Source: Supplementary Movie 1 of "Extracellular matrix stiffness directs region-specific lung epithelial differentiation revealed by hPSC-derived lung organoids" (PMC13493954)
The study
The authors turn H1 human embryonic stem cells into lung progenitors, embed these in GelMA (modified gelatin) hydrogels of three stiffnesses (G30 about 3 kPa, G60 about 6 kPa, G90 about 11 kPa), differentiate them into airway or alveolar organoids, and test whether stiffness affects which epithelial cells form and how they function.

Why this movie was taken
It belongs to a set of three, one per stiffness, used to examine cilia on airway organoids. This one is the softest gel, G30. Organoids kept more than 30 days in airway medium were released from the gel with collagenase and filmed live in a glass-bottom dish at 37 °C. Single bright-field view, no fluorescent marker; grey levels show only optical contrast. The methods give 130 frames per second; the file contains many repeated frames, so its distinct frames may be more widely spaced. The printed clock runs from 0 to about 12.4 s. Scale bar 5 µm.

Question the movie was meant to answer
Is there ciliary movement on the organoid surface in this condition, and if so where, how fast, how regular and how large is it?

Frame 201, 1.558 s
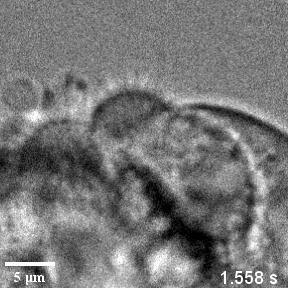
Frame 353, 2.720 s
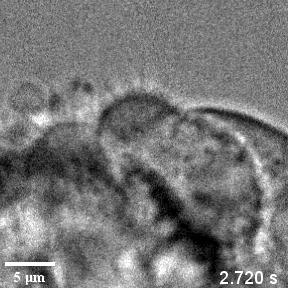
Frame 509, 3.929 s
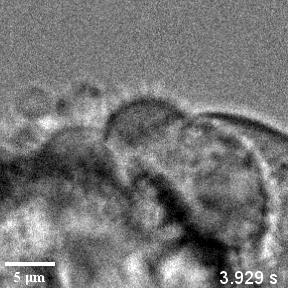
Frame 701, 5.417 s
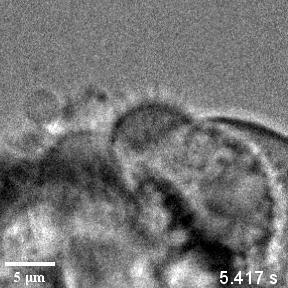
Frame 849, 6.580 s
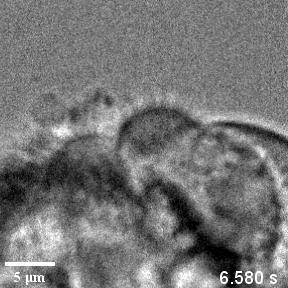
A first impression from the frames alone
The slow and fast rhythms speed up and slow down together, so two supposedly separate beats may share one control. The earlier per-interval measurements, paired for seven consecutive intervals, give slow notch rate / fast vesicle rate of 4.4/7.7, 5/8.2, 4.3/8.0, 4.3/7.6, 4.9/8.1, 4.0/7.4 and 4.6/7.9 Hz. The two rise and fall together (correlation about 0.88, n=7), yet their ratio is not exactly 2: twice the slow rate exceeds the fast rate in every pair. A pure second harmonic would need an exact factor of two. Independent cells would not be expected to covary. A shared influence (ATP, calcium, temperature, fluid load) or hydrodynamic coupling between two ciliary patches would fit. Each interval of about 1.2-1.5 s resolves frequency only to roughly 0.7-0.8 Hz, so the changes are near the resolution limit and the pattern could be chance.

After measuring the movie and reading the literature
Two cilia rhythms: shared speed changes not shown
Two beating rhythms (about 4-5 and about 8 per second) really exist side by side on this soft-gel organoid, but the claim that they speed up and slow down together holds only for one way of cutting the movie into intervals; a medium-gel organoid does show such shared changes, for reasons that could still be technical.

Neighbouring ciliated cells can share a pace because they share fuel, calcium or the fluid they push. The first reader proposed such a link between a slow rhythm in the notch between two domes and a fast one at the round vesicle.

The claim needs rates that covary wherever the movie is cut, and in this G30 movie they do not. Two rhythms are real: after registering every frame on cells away from the cilia, 3.5-5.5 Hz remains in a few notch streaks and 7-8.5 Hz on the vesicle, the dome below and part of the notch, with background silent. On the reader's seven intervals I recover nearly the same rates and r=0.89, rarely matched by surrogates (0.5%). But moving the cuts 0.35 s gives -0.07 and about half a second makes it negative; regular grids average 0.04-0.22. Continuous tracking gives -0.03 to 0.16, none beyond surrogates. The methods recover fully shared synthetic modulation and two separated parts of the fast patch (r 0.91). Yet the two notch halves barely agree on the slow rate, so a weak link could hide.

An exact harmonic is unsettled: peaks lie near 4.01 and 8.04 Hz, and coupling of the 3.5-4.7 Hz part is marginal (p 0.03-0.09), but whole-band 2:1 locking to the vesicle is not significant. The 8 Hz motion itself is locked 1:1 between vesicle and notch.

The sibling movies disagree. In G60 a 5.4 Hz patch and a 9.06 Hz patch covary at r 0.57-0.72 under four registrations and after separate band-passing; cilia-free tissue gives 0.10-0.27, not significant. A 4.3 Hz patch follows less steadily (0.25-0.57). There is no phase locking. Unregistered pixels do not show it (r 0.13). The near-equal fractional swings fit a common biological influence or uneven frame timing equally well, and I cannot separate them. G90 shows no consistent covariation. So clear covariation is seen in 1 of 3 movies, and not the one claimed.

The passages and Fig. 3 copy I read report one mean rate per gel, 3.78 Hz for G30, with no rates over time. Patchy beat frequency with local synchrony is known from zebrafish nose. The cause is untested. For this movie the shared-control reading should be dropped; for G60 it deserves recordings with frame timestamps.

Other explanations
1. Shared control, G30, about 10%. For: reader's grid; G60. Against: all continuous G30 tests.
2. One beat and its second harmonic, about 10%. For: full-record peaks 4.01 and 8.04 Hz; for the 3.5-4.7 Hz part, coupling to notch fast p=0.03, bright spot p=0.03, vesicle p=0.09 (uncorrected); notch 2:1 p=0.05, dome and bright spot p=0.07. Against: vesicle 2:1 p=0.14; phase difference runs about 9-12 cycles in 12 s, inflated by jumps at weak amplitude; slow map confined to the notch. Not settled, especially inside the notch.
3. 8 Hz motion shared by vesicle and notch: supported for the fast band only (1:1 locking 0.66, shuffle 95% 0.41; rate r 0.38). Apparent slip of about 1.5 cycles near 5.3-6.5 s when amplitude is low. Beat coupling versus passive transmission undecided.
4. Organoid jitter: real, spoils unregistered estimates, does not produce the r=0.89, which appears only after per-frame registration.
5. Uneven frame timing, which would scale all rates together: not needed in G30. In G60 it is the main rival: the 5.4 and 9.06 Hz patches swing by nearly equal fractions (ratio 1.08-1.16, slope 1.15-1.24). Against: the 4.3 Hz patch swings 2.4-3 times more (noisier). No lamp line was available as a clock.

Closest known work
Nearest opened: PMC9940908 (zebrafish nose). Same: beat frequency is patchy, patches are stable, synchrony is local. Differs: zebrafish epithelium; no slow-fast covariation in the passages read. Left as new: only the unproven G60 shared modulation of patches at unlike rates.
PMC10394421 (opened): airway culture frequency maps with a spread of rates per field. Differs: no pairwise rates over time in the passages read.
PMC3973360 (opened): n:m locking and phase slips of coupled Chlamydomonas flagella; the framework used here. Differs: two flagella of one cell.
PMC11444503 (not opened, opening only): calcium-dependent metachrony in airway; related to shared calcium, not a covariation result.

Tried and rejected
Drift-only registration in G30 (jitter contaminates 5-7 Hz). Notch kymograph (too noisy to count beats). Vesicle vs bright spot as control in a check (boxes overlap; replaced). Script in a check returned nothing; rerun lighter. G60 free upper-tissue registration lost the effect (r 0.01-0.07) but jittered by 6.8 px; bounded local registrations restored it (upper one had 97 of 534 frames interpolated). G60 n:m locking 5:3, 2:1, 3:2: none. Movies 4-6 (fluorescent beads) not opened: not comparable.

